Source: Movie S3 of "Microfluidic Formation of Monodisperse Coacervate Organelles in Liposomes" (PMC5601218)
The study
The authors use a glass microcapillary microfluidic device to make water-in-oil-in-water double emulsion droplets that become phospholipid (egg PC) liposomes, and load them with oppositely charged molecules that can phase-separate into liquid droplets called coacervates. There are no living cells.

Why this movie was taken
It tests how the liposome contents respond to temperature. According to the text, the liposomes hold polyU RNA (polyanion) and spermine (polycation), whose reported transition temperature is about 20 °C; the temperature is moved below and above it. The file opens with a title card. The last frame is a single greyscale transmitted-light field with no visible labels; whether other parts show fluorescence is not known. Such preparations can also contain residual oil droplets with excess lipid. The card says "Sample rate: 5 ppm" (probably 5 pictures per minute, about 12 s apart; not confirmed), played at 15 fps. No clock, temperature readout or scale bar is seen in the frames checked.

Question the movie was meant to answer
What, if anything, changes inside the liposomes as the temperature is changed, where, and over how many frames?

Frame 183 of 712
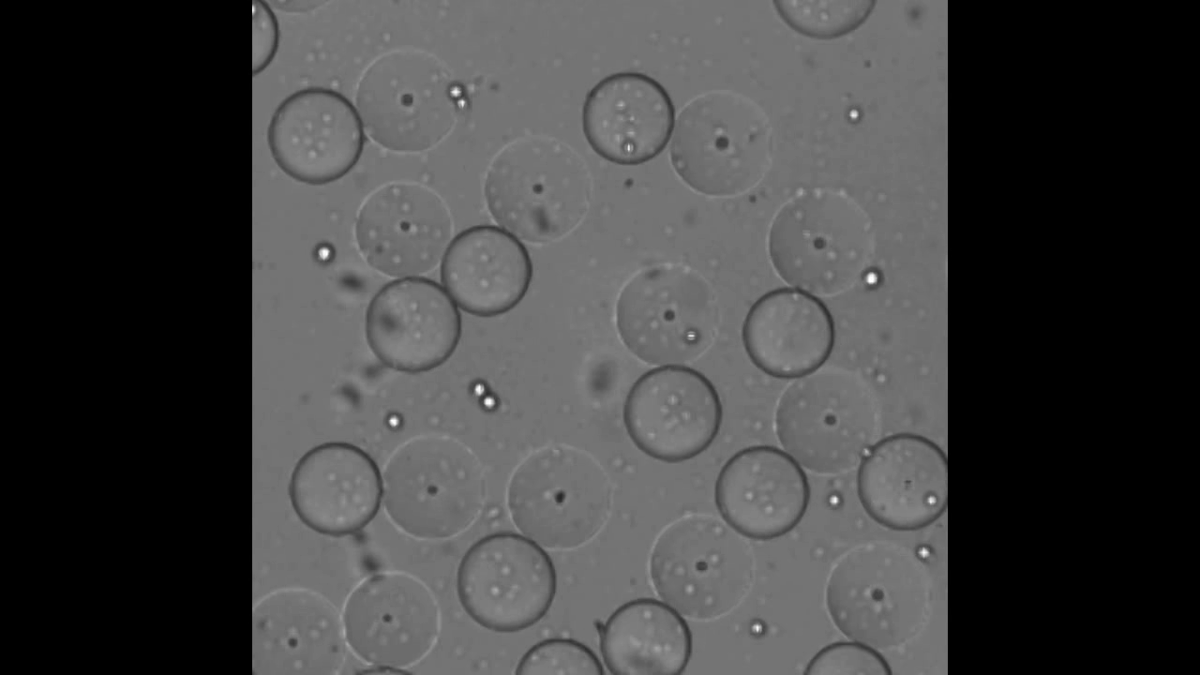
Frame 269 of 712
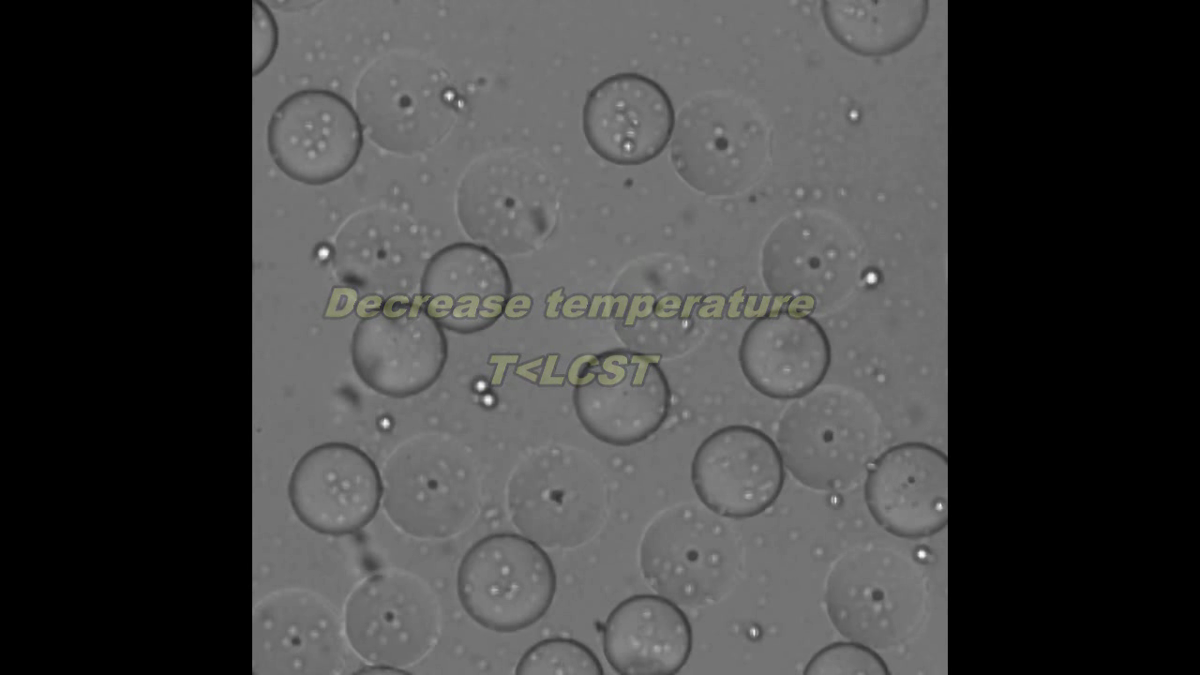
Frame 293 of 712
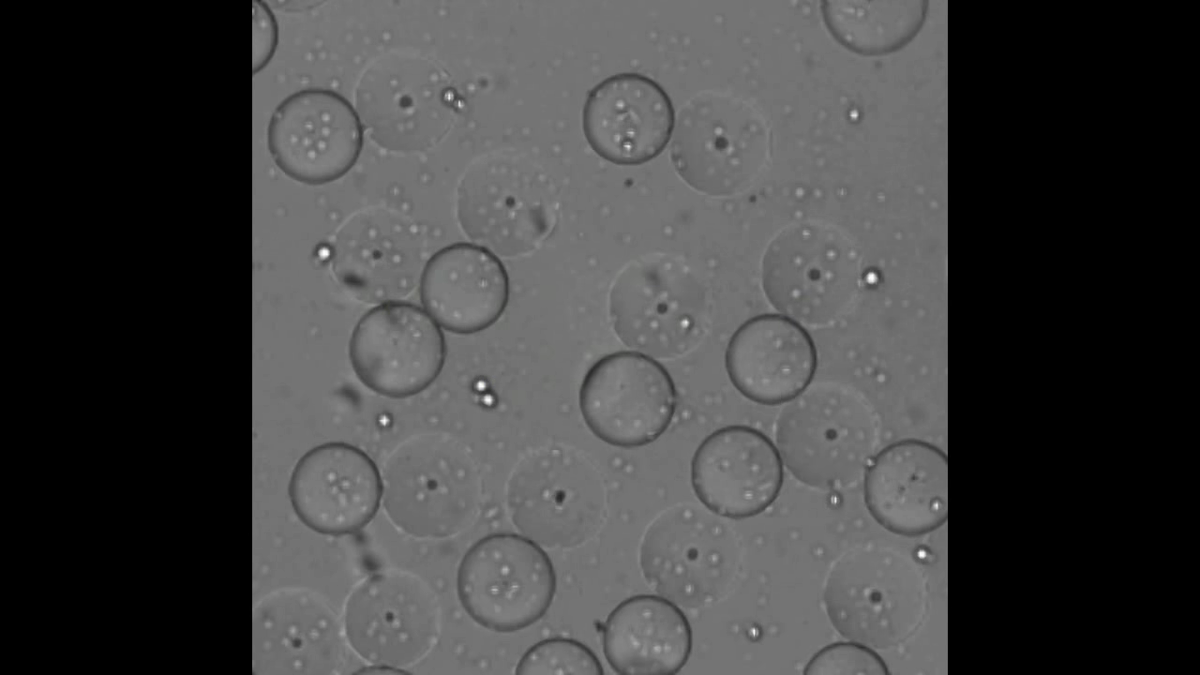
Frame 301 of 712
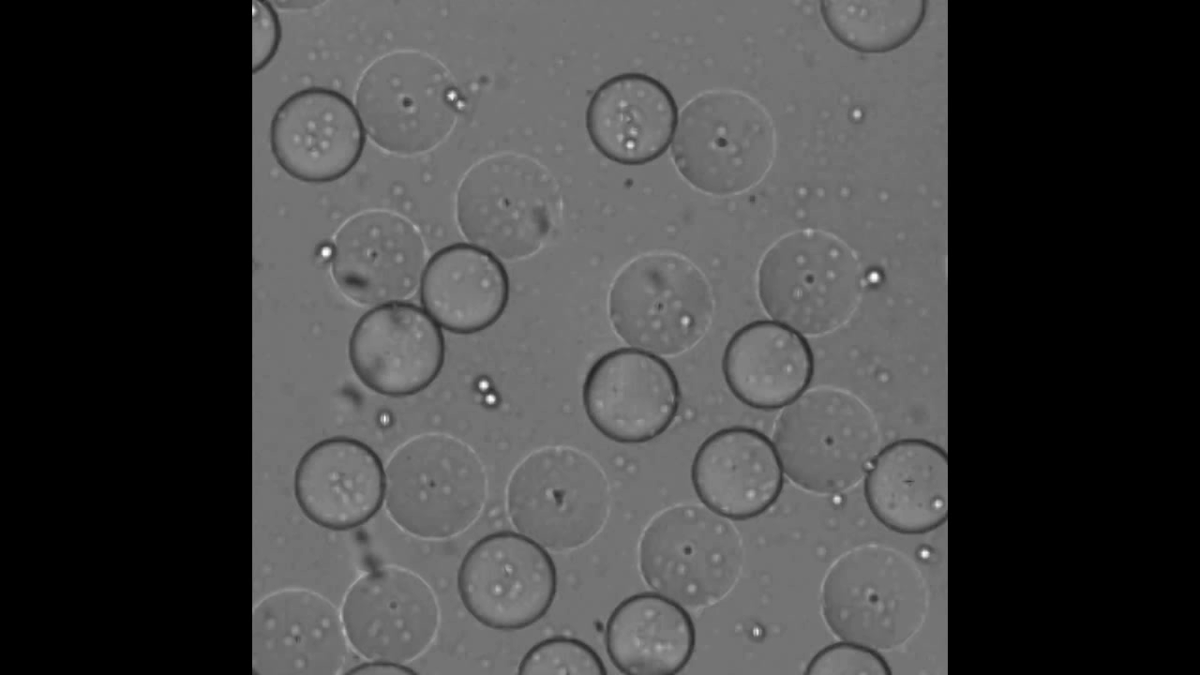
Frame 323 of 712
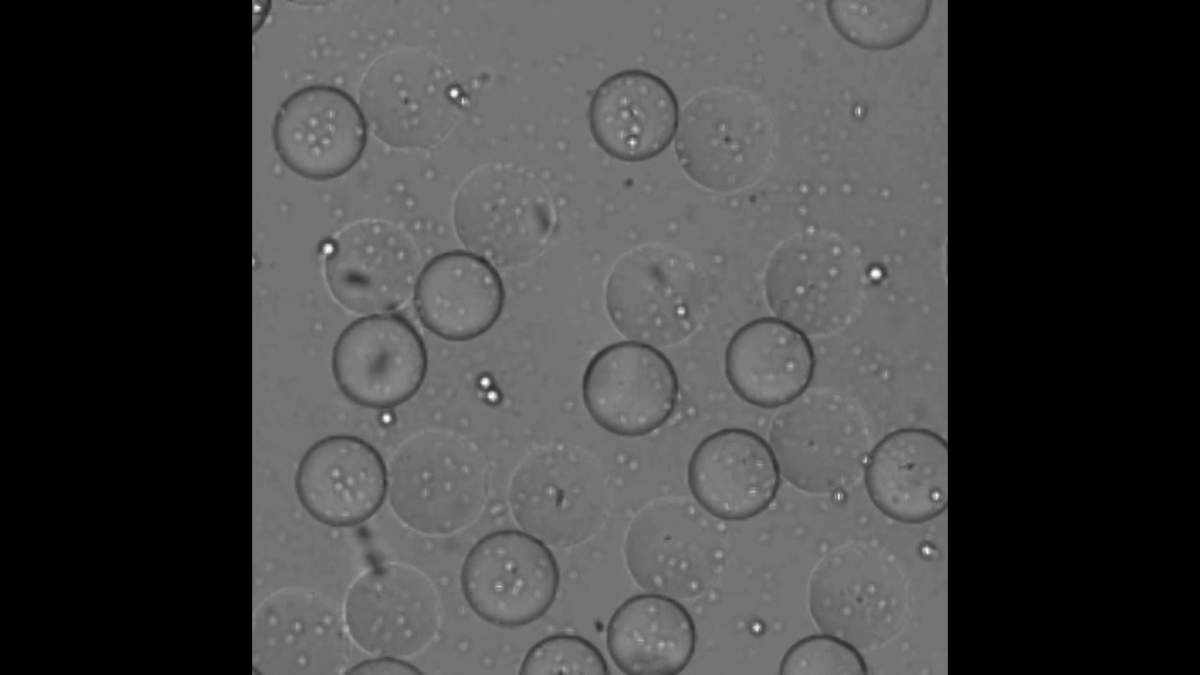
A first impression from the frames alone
The same liposome makes a round coacervate before the temperature cycle and an irregular one that stays unrounded after it. Seen: this liposome holds one compact, round body from about frame 142 to 293 and loses it by about 319-323. After warming it regains a body that stays hooked, blocky or angular through 711, about 190 frames after most neighbours reached one compact body. Known: liquid coacervates normally fuse and round under surface tension. Inference: the cycle may have changed the material here, through lipid or oil coating the droplets, RNA ageing or trapped residue, or the body may be touching droplets that cannot merge. Because the vessel serves as its own control, a fixed difference between liposomes is a weaker explanation.

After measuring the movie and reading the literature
One liposome's rewarmed droplet stays a lopsided pair
In 1 of 12 artificial cells that could be measured to the end, the RNA droplet that was round before cooling came back after rewarming as a large and a small lobe that stayed joined without rounding, most likely two droplets that were slow to fuse, and the movie cannot show whether the temperature cycle had anything to do with it.

What cannot be tested comes first: there is one cycle, one field, no label for RNA or lipid, and no view before frame 75. The cause of the shape, and any role for the cycle, are therefore untested.

The shape change itself is there. Before cooling the target's droplet is round, aspect ratio 1.09. In the cold its centre shows no dark remnant, by a measure that does find the wedge in the neighbouring liposome MID. After rewarming, from about frame 535, the body is elongated in 97% of 89 decoded frames and still at 1.93 in the last block. It is the only one of 12 adequately tracked liposomes above 1.4 at the end; one more, TL, is borderline at 1.38, and the other ten are 1.04-1.15. It turns, and background subtraction does not remove the elongation, so it is an object. The words hooked or blocky go beyond a body nine pixels wide.

How it arose is informative. At 485-533 there are two pieces, a large and a small one, in 20 of 25 frames; at 535-559 there is one piece in 13 of 13, with about the summed area. The plain reading is two droplets that met and had not fused. Liposome E shows the same kind of body for 146 frames and then rounds in one decoded step, 1.57 to 1.04: liquid after the cycle, but slow to start merging. In Movie S2, with no cycle and different chemistry, 1 of 5 liposomes also stays unrounded to the end.

Several measurements go against this reading. The target never rounds in 182 frames, about 36 minutes if frames are 12 s apart, whereas the longest elongated run before cooling in 11 liposomes without debris was 18 frames. The lobes creep together slowly and the fitted minor share rises, which might mean stiff material. Long runs went from 0 of 11 to 2 of 12, which chance can explain. The argument that the vessel is its own control is weakened by MID, which was irregular before cooling and round after, because of debris.

The source paper reports fusion into one droplet. Its Fig. S15b shows this field with both elongated bodies, enlarges a round one and does not comment. Condensate droplets that touch without merging are described in simulation in PMC11788481, and slow RNA condensates in PMC9706566. What is left as new is a single uncommented slow pair. Interest is low.

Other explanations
1. The cycle changed the material or its surface (lipid or oil coat, ageing, partial gelling), about 0.17. For: elongated runs over 40 frames in 0 of 11 liposomes before and 2 of 12 after, slow lobe approach, slight nub in TL (AR 1.10 before, 1.34-1.38 after). Against: 0/11 versus 2/12 is not a significant difference (one-sided exact p about 0.26, my arithmetic); E rounds in one decoded step; ten of 12 are plainly round after the same cycle; uncycled case in S2. The history before frame 75 is unseen, so earlier slow fusion could have been missed. 
2. A solid or residue particle stuck to a round droplet, about 0.15. For: lasting shape while turning; MID is a real example before cooling (elongated run 76 frames, wedge left in the cold, gone after the 391 jump, later AR 1.10-1.14). Against: nothing dark at the target's centre in the cold; the satellite appears after rewarming among newly formed droplets. An out-of-focus or off-centre particle is not excluded. 
3. Imaging artefact, about 0.03: tested, came out against.

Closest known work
Nearest opened: PMC5601218 (source): same field and cycle, reports fusion to one droplet; what is left is only that one liposome's droplet did not round within the movie. PMC11788481 (opened, passages): simulated condensate droplets that touch but fail to merge because stickers exchange slowly; same kind of outcome, but simulated and with no cycle. PMC9706566 (opened, passages): polyA/Mg droplets with very slow internal mixing that still fuse to spheres, and it cites arrested fusion in long polyA; different RNA, and there polyU is the faster species, which speaks against easy arrest here. Abstract openings only: PMC9156751 (Dhh1/RNA condensates differ within one population, some arrested); PMC11338219 (interface crosslinks in distilled water suppress coacervate fusion). The paper's ref. 17 (polyU/spermine system) was not found or read. No search returned unrounded polyU/spermine after a temperature cycle; the searches were few.

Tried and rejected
Ghost-spot distortion (AR stays 1.96 after subtraction). Focus or jump artefact (neighbours round across the same steps). Particle at the target's centre in the cold (not found with a measure that does find MID's wedge). Cycle leaves droplets generally solid (E rounds at 601; ten of 12 round at the end). Significant rise in long doublets after the cycle (0/11 to 2/12, not significant). First trackers for A, B, C were captured by debris or title text; replaced in a check, except B after the cycle, which stays unusable. Blob counts were contaminated by background spots and not used.

